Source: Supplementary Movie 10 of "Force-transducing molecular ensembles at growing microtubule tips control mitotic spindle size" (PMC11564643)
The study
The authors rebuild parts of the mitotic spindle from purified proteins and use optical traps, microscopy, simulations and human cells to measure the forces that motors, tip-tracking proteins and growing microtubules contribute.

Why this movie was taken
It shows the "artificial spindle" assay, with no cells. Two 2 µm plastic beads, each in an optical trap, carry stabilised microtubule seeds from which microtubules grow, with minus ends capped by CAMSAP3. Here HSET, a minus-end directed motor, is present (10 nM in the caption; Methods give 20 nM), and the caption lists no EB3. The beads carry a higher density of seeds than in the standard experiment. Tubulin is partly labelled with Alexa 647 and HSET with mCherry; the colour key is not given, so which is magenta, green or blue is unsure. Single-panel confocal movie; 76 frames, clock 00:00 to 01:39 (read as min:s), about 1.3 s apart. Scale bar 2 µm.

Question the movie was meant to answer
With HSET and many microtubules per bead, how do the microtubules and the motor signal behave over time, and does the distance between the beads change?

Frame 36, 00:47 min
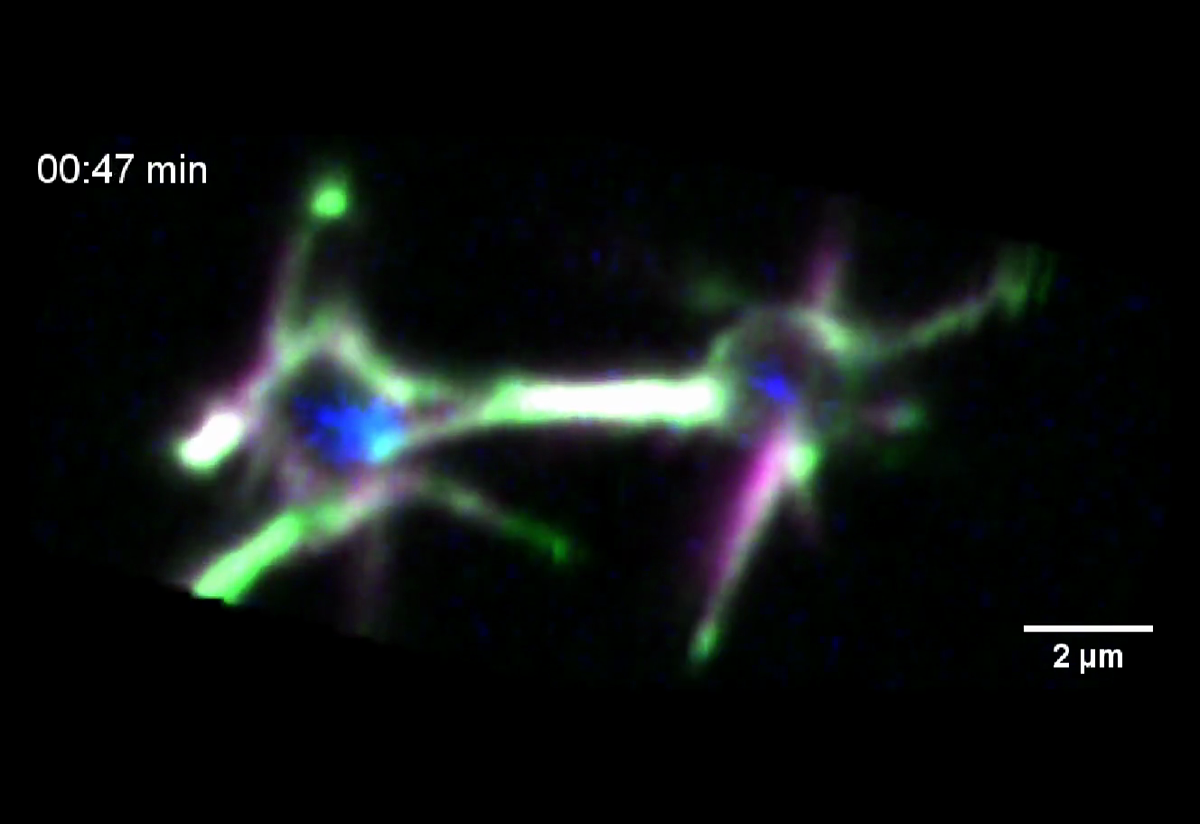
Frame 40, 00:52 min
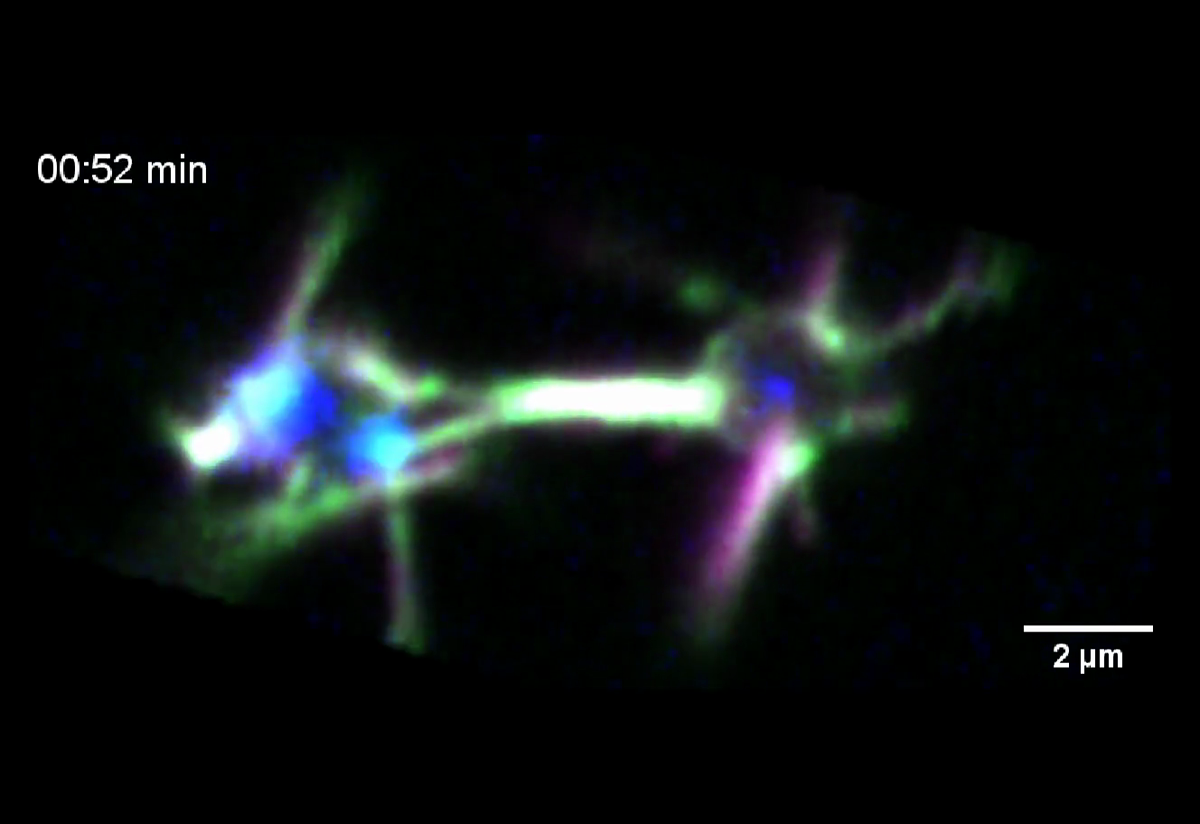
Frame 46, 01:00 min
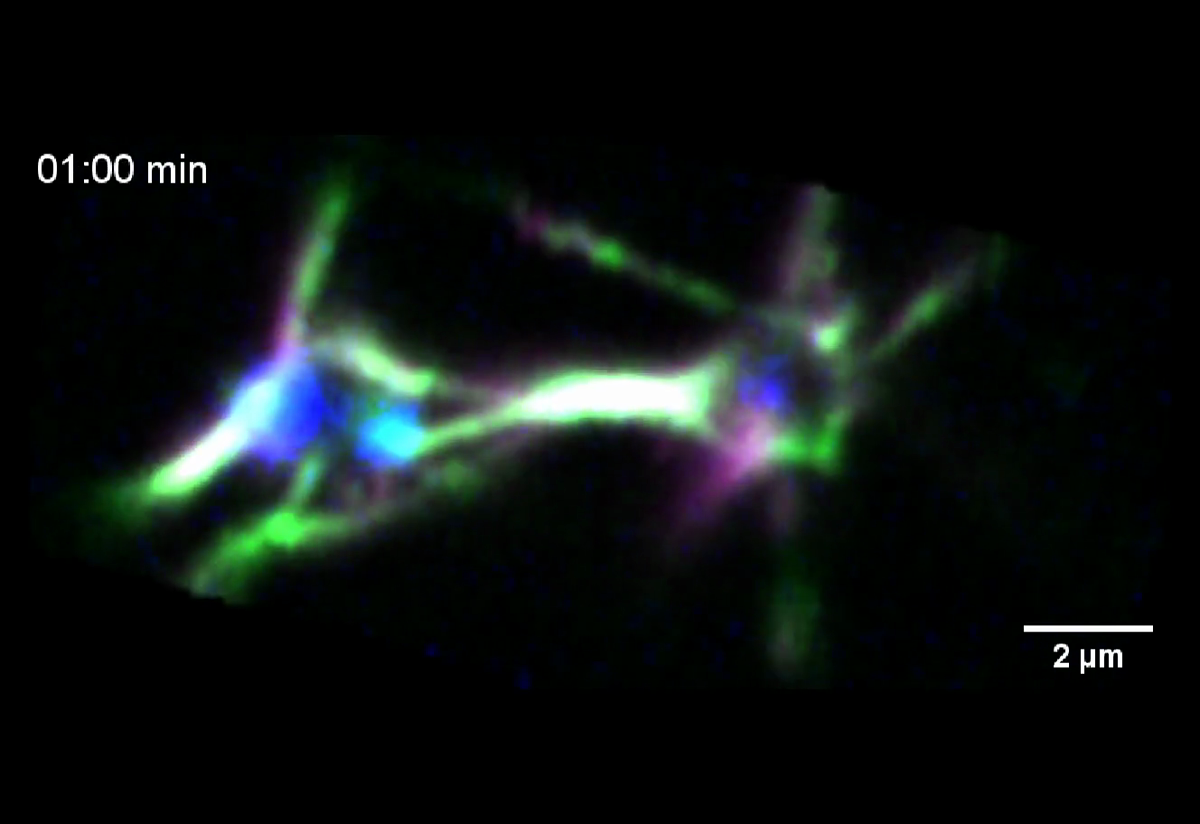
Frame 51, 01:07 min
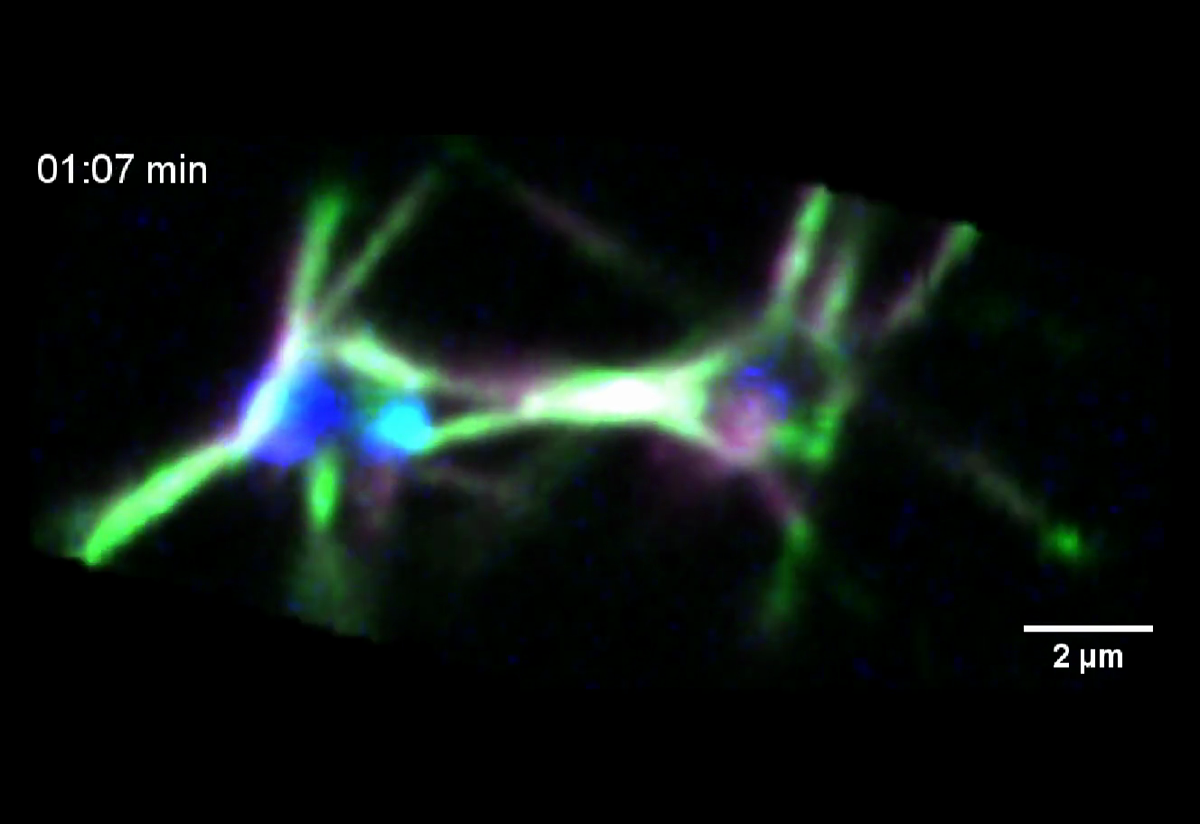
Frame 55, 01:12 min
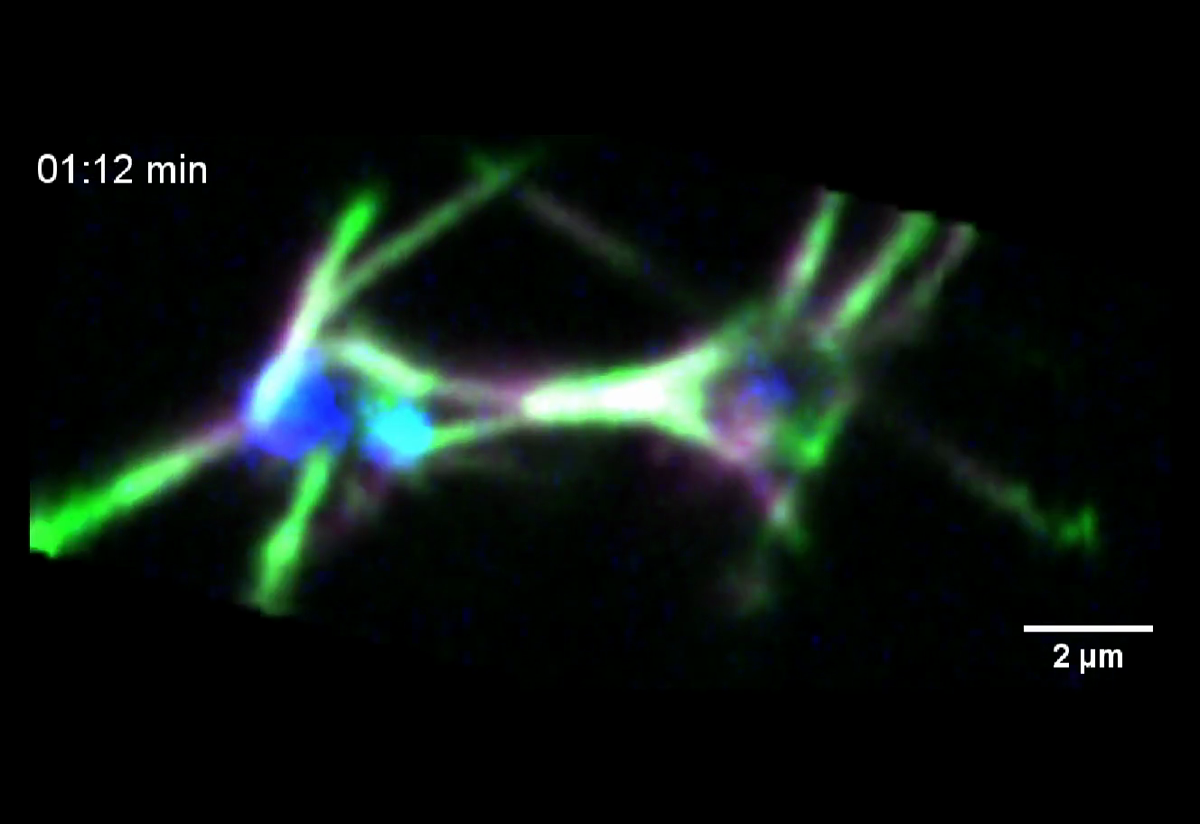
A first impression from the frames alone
The right bead creeps inward over tens of seconds and returns over several seconds, too slowly for a free trap recoil. Seen in frames: the speckle inside the right bead shifts inward by roughly 0.4-0.5 µm from the start to about 01:00-01:13, then drifts back most of the way between 01:13 and 01:20 rather than in one frame. Established: a 2 µm bead in water in a typical optical trap relaxes in milliseconds. Inference: if the inward shift was real displacement under load, the multi-second return means the remaining bridge still held the bead and yielded slowly, as crosslinker friction or gradual motor slip would allow. The 01:15 event would then be partial failure followed by creep. The speckle may move within a rotating bead, and the trap stiffness is not given.

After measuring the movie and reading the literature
A pulled bead returns unevenly over several seconds
In one recording a motor-linked microtubule bridge draws a trapped bead about 0.45 µm inward, then lets it back over about nine seconds, with one clear jump and one unclear one, and starts pulling again; the cause of the slow return was not tested.

The first reader saw the right bead drawn inward and coming back too slowly for a free trap recoil, and proposed friction or slip in the remaining bridge. The displacement is real; the cause is open, and this is a single event in one recording.

What could not be tested comes first. No force record, trap log or HSET titration accompanies the movie. One test that the reading needs, equal recoil of the left bead, did not support it: the left bead returns about 0.1 µm while the right returns 0.43-0.45 µm, and its five markers disagree at the clearest jump. Aggregates on that bead weaken the test in both directions.

The right-bead speckle lies 0.44-0.47 µm inward by 01:02-01:13, and returns to about 0.13 µm from its start by 01:19-01:21. Whole-bead registration, bridge end, rim and speckle all give a return of 0.42-0.51 µm, so the bead itself moved. While loading, the left bead moves the opposite way by a similar amount, as if the two are drawn together. Rates of 12-18 nm/s fit the paper's range.

The return takes about nine seconds. Of 75 frame intervals, only those into frames 57 and 60 have a whole-bead shift of 4 px or more, both outward; only frame 60 is a jump in all four markers. At frame 57 the bridge and rim move but the speckle hardly does, so reorientation of the aster contributes. The speckle also moves into frame 58 while the others pause, and by itself it places only 29% of the return in the two jumps, against 73% for whole-bead registration; it fits a ramp slightly better than two steps. I therefore claim an uneven return with one clear jump, not a proven staircase.

Partial loss of load-bearing links, with survivors that pull again, is my preferred account (about 55%). Motor slip remains a serious rival or partner; slippage is known for the kinesin-14 Ncd.

The source paper already describes the saw-tooth and attributes drops to breakage or catastrophe. Three of its four HSET-only supplementary traces show returns that are stepped, partial or gradual-looking. It does not discuss their time course or analyse Movie 10. Neither of the two other movies opened offers a return to compare. What is left as new is an image-resolved example in a dense bridge, of modest interest. The force trace for this recording would separate failure from slip.

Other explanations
1) Smooth yielding by motor slip or crosslinker friction (first reader): about 20% as main cause. For: 9 s return; speckle alone fits a ramp slightly better; tail slippage is known for kinesin-14 Ncd. Against: the frame-60 jump, in 4 of 4 markers, the only such of 75 intervals. It may coexist with partial failure.
2) Bead rotation or aster reorientation causing much of the apparent return: about 15%. For: frame 57, speckle 1.5 px against bridge end 15 px; left bead barely recoils. Against for the whole event: all four markers end 0.42-0.51 µm outward, and y is steady.
3) Microtubule growth lengthening the bridge: about 5%. Growth near 75 nm/s exceeds the mean return of 40 nm/s, but does not predict a one-frame jump.
4) Trap or stage movement: about 5%. Opposite bead movement while loading argues against; beads were placed before recording; but the one-sided return leaves a movement of one trap not excluded without a log.
5) Single free trap recoil: contradicted in all four right-bead markers.

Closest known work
Nearest: PMC11564643 (source, opened in passages and figures): same assay and motor, same slow pull, partial and multi-step returns and re-pull. Left as new: only an image-resolved view of one such return with dense seeds.
PMC5992172 (opened, passages): full-length kinesin-14 Ncd slips through diffusive tails and gives sub-pN forces; different motor, no return of a loaded bead described in the passages read.
PMC6037785 (abstract only): HSET-tubulin clusters and asters; abstract mentions no trap.
PMC6200392 (abstract only): PRC1/Kif4A sliding and stalling; abstract mentions no recoil.
Searches in checks gave no title or abstract on multi-second bead return in HSET bridges; full texts were not searched.

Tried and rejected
Bead-disc fit: unreliable with uneven rim and magenta patch. Left-bead blue centroid: aggregates dominate after about frame 22. Edge detector fails in single frames 45, 47 and 59; medians and registration used instead. A clean 'two-step' claim: narrowed, because frame 57 is not seen in the speckle and the speckle moves into frame 58. Bridge brightness: green about 20% saturated, not interpreted. Duplicate frames: none identical.

